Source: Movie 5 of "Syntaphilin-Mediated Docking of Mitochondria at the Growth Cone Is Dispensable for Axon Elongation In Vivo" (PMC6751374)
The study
The authors film mitochondria in single retinal axons growing along the optic tract of living, anaesthetised zebrafish embryos at about 50-55 h after fertilisation, and test what the mitochondrial anchoring protein Syntaphilin does there.

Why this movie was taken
It is part of the basic description of wild-type growth cones, before any mutant is examined. Left panel: mitochondria (mitoEGFP, green) and the axon and growth cone (red; TagRFP on the plasma membrane plus Lifeact-TagRFP on actin filaments). Right panel: mitoEGFP alone, in white. Each frame is a maximal projection of a confocal stack, lateral view, anterior to the left, 1 min apart. The clock (hr:min) runs from 00:00 to 00:35. Scale bar probably 3 µm (the attached caption says 5 µm).

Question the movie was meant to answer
Where are mitochondria within the growth cone, and how does their position relate to growth cone behaviour over time?

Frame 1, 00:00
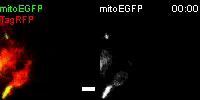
A retinal ganglion cell axon is growing along the optic tract, presumably toward the tectum, led by its growth cone. From other work, actin polymerising at the periphery pushes out filopodia and lamellipodia, while microtubules from the axon shaft fill the central region and serve as tracks for kinesin- and dynein-driven mitochondria. Mitochondria can supply ATP and buffer calcium where they stop, and Syntaphilin can dock them on microtubules. This wild-type recording asks whether mitochondria enter the motile front or stay behind it, and whether their position tracks advance, pausing or turning.

At the start the growth cone is a compact, broadened tip with one short process extending forward from its leading side, marked by the membrane and Lifeact TagRFP. Its most obvious mitochondrial signal is an elongated mitoEGFP body, one mitochondrion or several packed together, at the neck where axon shaft meets growth cone. The broad part holds only faint, diffuse mitoEGFP, which could be unimported reporter or bleed-through, so no distinct mitochondrion is resolved near the leading edge. The neighbouring labelled mass and the small separate mitoEGFP spot may belong to another cell or axon. Whether the neck mitochondria are anchored or merely pausing cannot be told from one frame.

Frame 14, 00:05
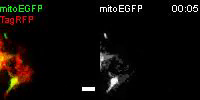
The growth cone is reshaping its front while its mitochondria move up into its base. The single forward process is gone by 00:01. The cone then elongates, and from 00:03 it spreads into a broader, fainter TagRFP veil with thin extensions toward the neighbouring mass, consistent with actin-driven lamellipodia and filopodia exploring the tract. The outer edge gains little net ground.

The neck mitochondria shift forward by about one scale-bar length, both ends moving, while the separate mitoEGFP spot stays nearly put, so this is not drift. The rod becomes a compact wedge with a trailing tail at the cone's base by 00:05. They are therefore not fixed in place. The net shift is far slower than typical continuous kinesin runs, so brief runs or carriage with advancing microtubules and cytoplasm are both plausible. Bunching probably reflects microtubules splaying or ending there. The veil still holds no distinct mitochondrion. The stronger diffuse mitoEGFP at 00:05 also appears in the neighbouring mass, so it need not mean mitochondria have entered the periphery.

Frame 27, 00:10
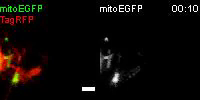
The growth cone replaces its broad veil with one dominant forward process, probably as actin assembly becomes concentrated at that site while the rest of the edge withdraws. By 00:06 the veil has resolved into a pointed forward arm and a side arm toward the neighbouring mass. The forward arm thickens, narrows at its base by 00:08 and is club-shaped at 00:09, then stout again at 00:10. Its tip ends roughly half a scale bar beyond the earlier edge, mostly gained by 00:07, while the side arm fades and fragments.

The mitochondria do not follow this protrusion. Their front stays at the cone's base while the trailing tail draws in, leaving a compact cluster by 00:09, so the earlier forward shift has largely stopped. Protrusion here therefore does not require the main cluster to enter the process; ATP could diffuse that short distance. Faint mitoEGFP specks in the arm at 00:09–00:10 follow the TagRFP shape, so bleed-through remains possible, though small mitochondria cannot be excluded.

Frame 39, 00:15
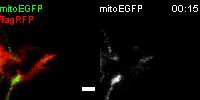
The growth cone goes through another cycle of spreading and then focusing, ending with a fast forward extension. The stout arm broadens by 00:11 into a fan-like veil at 00:12, and narrows again at 00:13 without net advance. By 00:14 it has become a long, pointed process. Its tip ends about one and a half scale bars beyond its 00:10 position, with most of that gained between 00:13 and 00:14. Such a jump probably reflects actin assembly focused along one heading, perhaps with bundling and better adhesion, although Lifeact and membrane share the TagRFP signal.

The main mitochondrial cluster stays at the cone's base, so the gap to the tip widens. It turns to lie more nearly in line with the new process, probably following microtubules realigning there. By 00:15 a beaded mitoEGFP strand runs back along the shaft, suggesting mitochondria arriving or a tail stretching or leaving; one-minute sampling cannot settle direction.

A small mitochondrion may already have gone ahead with the extension. At 00:14 a faint mitoEGFP spot sits in the distal half of the process, nearly two scale bars ahead of the cluster, and is over twice as bright as parts with equal or stronger TagRFP. Bleed-through therefore does not easily explain it, though at 00:15 part of the distal signal overlaps the brightest TagRFP.

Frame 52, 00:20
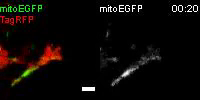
The axon appears to be consolidating its new extension: the distal half of the long process becomes the growth cone, while the proximal half narrows toward axon shaft. The tip holds until about 00:18 as the process thickens behind it, then gains up to half a scale bar by 00:19. By 00:20 it splays into a palm with several points, consistent with renewed actin-driven exploration.

The main mitochondria follow late. The trailing strand meets the cluster as a bent tail at 00:16; at 00:17 a straighter rod is followed by a separate short piece on the shaft, which closes up behind it by 00:18–00:19, favouring arrival. The rod creeps until 00:19, then stretches by 00:20, its front advancing nearly a scale bar into the narrowed neck. Microtubules invading the process probably carry it, although tension straightening the kinked shaft could contribute. Protrusion thus precedes the main advance.

A small mitochondrion probably leads them. A compact mitoEGFP spot stays in the process at 00:16–00:18, one and a half to two scale bars ahead of the rod; at 00:16 it is about four times brighter than parts with stronger TagRFP, which bleed-through cannot explain. It lies slightly farther forward at 00:19, and at 00:20 mitoEGFP lines one side of the palm almost to its edge. An overlapping axon in the projection cannot be excluded.

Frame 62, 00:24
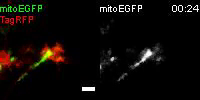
The growth cone's main mitochondria now travel up the consolidated process and enter the rear and centre of the palm, while its outer edge nearly stops advancing. At 00:21 the mitoEGFP rod is beaded. Its front reaches the palm's base by 00:22 and lies inside by 00:23. By 00:24 it has swollen into a wedge with a tapering tail, having moved about two scale bars in four minutes. With a 3 µm bar that is over 80 µm per hour, faster than the 1–50 µm per hour at which docked mitochondria ride the advancing cytoskeleton in other axons, yet well below fast motor transport [PMC3823856]. Short motor-driven runs probably add to carriage on advancing microtubules. The bulb probably forms where microtubules splay or end, as suggested for the wedge at 00:05.

The palm meanwhile reshapes, with transient points and a cleft, so the gap ahead of the main mitochondria shrinks to about one scale bar: they catch up during a pause. A faint trailing segment separates by 00:24, perhaps left behind.

A small mitochondrion probably lies nearer the leading edge. A mitoEGFP spot sits about half a scale bar or less behind one leading corner at 00:22–00:24, and at 00:23 it is twice as bright as places with similar TagRFP. At 00:24 it overlaps the brightest TagRFP, so the evidence is weaker than at 00:16.

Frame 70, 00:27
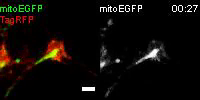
The growth cone sends a long, slender probe ahead while its body and main mitochondria stay largely in place. The palm has several short points at 00:25. By 00:26 a tapered arm reaches well forward of it, and by 00:27 this has thinned to a faint filopodium-like process in the same line, its tip about another scale bar farther out. Bundled actin probably supports it. The palm gains little ground.

The main mitochondria remain in the rear and centre, changing from a bulb with a beaded tail at 00:26 to a smoother wedge at 00:27 as the tail draws in. The mitoEGFP image at 00:25 nearly repeats that at 00:26, so their position at 00:25 is unknown. Their net forward shift is only about half a scale bar. A mitoEGFP spot beside the neighbouring mass moves as far, but it may be a mobile mitochondrion in another axon, so sample drift is possible rather than shown. No distinct mitochondrion enters the probe.

The trailing segment, suggested earlier to be merely left behind, instead moves about one and a half scale bars back along the shaft, mostly after 00:26. Drift cannot explain this opposite movement; dynein-driven retrograde transport is likely. Mitochondria thus probably move away from as well as toward the growth cone.

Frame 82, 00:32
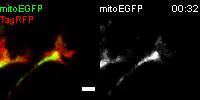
The growth cone abandons its probe and explores along diverging headings while its main mitochondria stay at the rear and centre. The slender forward process is gone by 00:28. The palm becomes triangular, then by 00:31 a cleft separates one arm projecting sideways from another pointing forward. Each gains only about half a scale bar or less, suggesting competing protrusion sites rather than sustained advance.

The mitochondrial front hardly moves. The tail draws in until the cluster is compact at 00:30, then stretches back along the shaft by 00:32. The cluster is thus held in place yet deformable, probably by motors pulling on local microtubules, or by shaft tension. No distinct mitochondrion is resolved in either arm, but by 00:32 a diffuse mitoEGFP patch in the sideways arm has brightened without a matching rise in TagRFP, so some mitochondrial material may be entering it.

The shaft segment moves about one scale bar toward the growth cone, mostly by 00:29, and a fainter spot trails it from 00:31. Usually only one such segment is visible, so it probably reversed, as bidirectional motor transport allows; one-minute sampling cannot exclude a newly arriving mitochondrion. The neighbouring mass extends a thicker process containing mitoEGFP, supporting a second axon.

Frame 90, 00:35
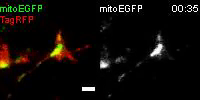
The growth cone's main mitochondria draw up from the shaft and realign toward the sideways arm while that arm becomes a slim point. By 00:33 most of the trailing tail has pulled in and the cluster's front has shifted more than half a scale bar to the arm's base. Motors on microtubules biased toward that arm probably explain this. A compact mitoEGFP spot appears inside the arm at 00:33 and persists through 00:35, moving slightly toward its tip. It coincides with the arm's brightest TagRFP, so bleed-through may contribute, but mitoEGFP is far brighter relative to TagRFP than in the forward side of the cone. A small mitochondrion has therefore probably entered the arm.

The forward side does not collapse: it thins to a point, and a slender beaded process, clear by 00:35, reaches about a scale bar beyond the earlier edge without a resolved mitochondrion, so no heading has won.

A faint segment remains where the tail ended, probably a mitochondrion left behind, and the shaft segment behind it barely moves.

Overall, the main mitochondria occupy the cone's rear and centre and often follow rather than lead protrusion, while a few small ones probably lie farther forward; this timing does not show that they stabilise an arm.

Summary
A retinal axon advances through cycles of exploration and consolidation. From other work, actin drives the motile edge, while microtubules carry mitochondria from the shaft. At 00:00 the main mitochondria sit at the growth cone's neck. They reach its base by 00:05 and stay there while the edge spreads, focuses into one arm (00:10) and sends out a long process (mostly 00:13–00:14). A small mitoEGFP spot, probably a mitochondrion, already lies in that process at 00:14–00:18, well ahead of the cluster. The process thickens, and by 00:20 its distal part is a new palm and its proximal part is narrowing into shaft. Only then do the main mitochondria advance substantially, entering the palm's rear and centre by 00:23–00:24 as its edge slows. A slender probe extends at 00:26–00:27 and is gone by 00:28. Diverging arms follow, and by 00:33 the cluster realigns toward the sideways arm. Fainter segments on the shaft move both ways or stay behind. Overall, the cluster moves about five scale bars, probably by motor transport and carriage with advancing microtubules.

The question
The movie answers the position part fairly clearly and the behaviour part only partly. Most mitochondria occupy the neck or base (00:00, 00:10), then the rear and centre of the cone (00:24–00:35). A small minority probably lies farther forward: a compact spot in the new process (clearest at 00:16, where bleed-through cannot explain it) and one within about half a scale bar of the leading edge (00:22–00:24, less certain). During elongation, then, the main cluster lags while little mitochondria appear to accompany the front. The process extends at 00:14, but the cluster advances mainly at 00:20–00:24, catching up as the edge slows. The 00:27 probe forms without a distinct mitochondrion and is soon lost. The alignment at 00:33–00:35 hints at a link with heading, but the movie ends before an arm wins. One axon and projected stacks, in which neighbouring axons may overlap, prevent causal conclusions.

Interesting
First, the main mitochondria advance in a burst after the process thickens (00:20–00:24), whereas a small one seems to go ahead with the protrusion (00:14–00:18). Microtubule invasion may gate the bulk, while the first few microtubules could admit small mitochondria. The lag is clear; the small forerunner is likely and the mechanism a guess. Imaging EB3 or doublecortin with mitochondria in many axons, then locally perturbing microtubules, would test it.

Second, the cluster stays together while changing shape, and fainter segments remain on or move along the shaft (00:24–00:35). This could reflect fission, exchange or deposition behind the cone. I am moderately sure that segments separate, but unsure of their origins. Photoconverting the cluster, filming every few seconds and inhibiting Drp1 would distinguish these.

Third, the cluster turns toward the sideways arm, where a compact mitoEGFP spot persists (00:33–00:35), although it coincides with the brightest TagRFP. Mitochondria may favour that arm, or merely follow its microtubules. Confidence is low, since the other side also extends a process. Longer recordings, bleed-through controls and light-controlled mitochondrial repositioning would test whether occupied arms survive longer.

